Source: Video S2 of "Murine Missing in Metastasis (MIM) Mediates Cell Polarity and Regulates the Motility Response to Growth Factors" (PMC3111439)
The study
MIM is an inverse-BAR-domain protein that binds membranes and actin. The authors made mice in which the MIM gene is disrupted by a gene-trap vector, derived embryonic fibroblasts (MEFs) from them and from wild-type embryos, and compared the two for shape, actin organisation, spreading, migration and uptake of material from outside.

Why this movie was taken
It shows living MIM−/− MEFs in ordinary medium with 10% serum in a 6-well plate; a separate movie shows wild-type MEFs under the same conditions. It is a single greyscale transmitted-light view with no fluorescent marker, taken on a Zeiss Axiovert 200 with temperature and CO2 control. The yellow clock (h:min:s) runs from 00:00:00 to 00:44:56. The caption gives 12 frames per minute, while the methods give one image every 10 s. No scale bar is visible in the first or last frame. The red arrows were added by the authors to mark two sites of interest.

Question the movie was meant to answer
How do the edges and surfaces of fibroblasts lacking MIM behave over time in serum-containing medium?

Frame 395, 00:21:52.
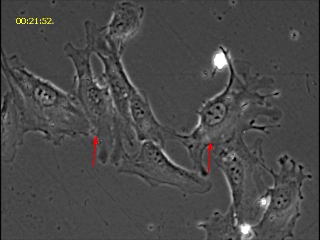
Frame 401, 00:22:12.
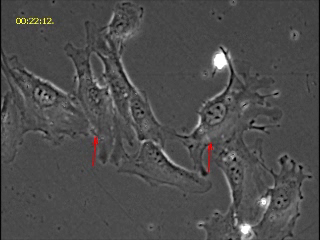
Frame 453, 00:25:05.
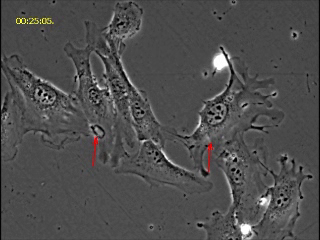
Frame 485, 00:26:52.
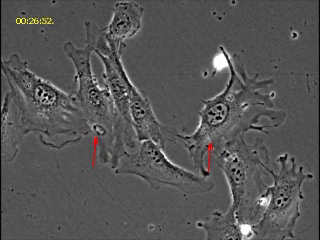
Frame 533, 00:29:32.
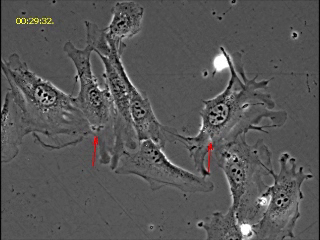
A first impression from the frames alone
The second ring starts at a lodged particle and opens to one side of a line. Seen: a particle lodges at the margin before 00:21:52, a thin oblique line appears next to it at about 00:22:12, an arc bows out from one side of that line, and the particle stays at one end of the ring. The ring is D-shaped at first rather than growing evenly from a point. Inference: a stuck particle could trigger local actin assembly like a phagocytic or contact-induced cup, or could pry open a weak cell-cell seam. The delay of minutes between lodging and line, and the one-sided growth, are specific enough to test. One event cannot exclude coincidence.

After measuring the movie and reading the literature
Membrane ring forms where drifting debris lodges
In one mouse fibroblast lacking MIM, a drifting speck settled where two cells meet and about a minute later a ring-shaped membrane ruffle formed beside it and shrank away, but two other specks followed on cells made no ring, so cause and effect are not shown.

The key tests come first. A trigger would need added beads, ring counts near and far from specks, and colours to tell the two cells apart; none can be done here. I tried to count rings automatically in both movies, but the detector ranked halos and nuclei above both known rings, so there is no base rate. By eye, 1 of 3 specks followed on cells was followed by a ring.

What happens at the left arrow is nevertheless real. A speck drifts in from the medium, crosses the elongated cell and moves to the notch where it meets its spread neighbour. It comes within about 8 px of its final place by frame 337 and settles over frames 375-397. A dark line then appears touching it, roughly continuing the seam; none of 2,000 random positions shows so large a change. A second wall appears 6-7 px away on the elongated cell's side while the first stays put for over 30 frames.

Three details change. The delay from settling is about one minute, not several. The arc does not measurably travel outward: it darkens near its final place while the lumen widens slightly. And there are two specks: the second reaches the other end of the line at about frame 399 and appears within the ring outline at 447. After collapse a tumbling rod moves toward the cell body while the first speck stays at the seam. That the rod is the second speck, and that it was taken up, is inference.

The ring itself is ordinary. The caption calls both arrowed sites dynamic dorsal ruffles, and the other contracts in the same way. Such rings start locally, can be pinned at cell edges and collapse, although they usually grow from points. A prised-open gap is unlikely, because both walls drift into one cell and vanish.

Did the speck start it? Contact and timing favour this, and beads can remodel fibroblast cytoskeleton. Against it, a speck on the spread knockout cell makes no ring, nor does one on wild-type cells, and the first speck stays lodged about 15 minutes after collapse without another. Debris may simply gather in a notch that also ruffles. I put a trigger at about 0.2.

No passage or figure I opened in the paper (Figs 2, 4, 5, 6, S6) describes specks or ring starts, and my keyword searches found no report of debris-started dorsal ruffles at seams. What is left as new is one coincidence in one movie: a modest lead that says nothing about MIM.

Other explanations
1. Coincidence at a shared notch (about 0.75). Seen: two specks drift along much the same path to the same place. Inferred: the notch collects debris whether or not it ruffles. Against: tight timing; no base rate could be measured. 2. Speck triggers a ruffle or cup (about 0.2): evidence as above; the ring is much wider than the speck and lies beside P1, unlike a cup zippering round it. 3. Speck prises open a weak seam (about 0.03): the line continues the seam, but both walls move together into the elongated cell and the ring vanishes without leaving a hole. 4. Artefact of focus, arrow or scratches (under 0.02): the ring grows through slow defocus and persists after refocus; random positions are negative. The scratch histogram had no clear peak and is not evidence either way. 5. P1 is an organelle: excluded, since it was followed in from the medium.

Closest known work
Nearest opened: PMC5481797 (passages). Same: fibroblast dorsal rings start locally, contract and collapse, and fronts can be pinned at a cell edge; the model starts rings from a local perturbation. Different: no debris and no linear start at a seam. Left as new: only that one ring began touching a newly arrived speck at a seam.
PMC4289068 (passages): CDRs grow from points as closed rings; differs in the linear, one-sided start.
PMC8355319 (passages): macrophage ruffles close on neighbouring membrane, and one circular ruffle starts at the cell edge; different cells, no debris trigger.
PMC7835802 (passages): 2 um beads on 3T3 fibroblasts remodel the cytoskeleton and are enveloped, in fixed cells; supports that contact can act, but shows no wide ring beside a bead.
PMC7416115 (abstract only): shared machinery of macropinocytic and phagocytic cups in Dictyostelium.
PMC3313965 (abstract only): Mtss1/MIM strengthens cell junctions; bears on the weak-seam idea.

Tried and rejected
The first automatic P1 track locked onto P2 and was discarded; the replacement was seeded by eye. Threshold ring area failed on the open outline. Texture-based cell area overestimated cover at 55%, so no chance rate is given. Scratch orientation was inconclusive. Ring censuses failed twice, without recovering the known rings, so they count neither for nor against. Flicker maps only located specks for inspection by eye; this is not a full census, so 1 of 3 counts the specks followed, not all specks present. Ring 1 exists at frame 1, so its start cannot be tested. Even frames were not available.

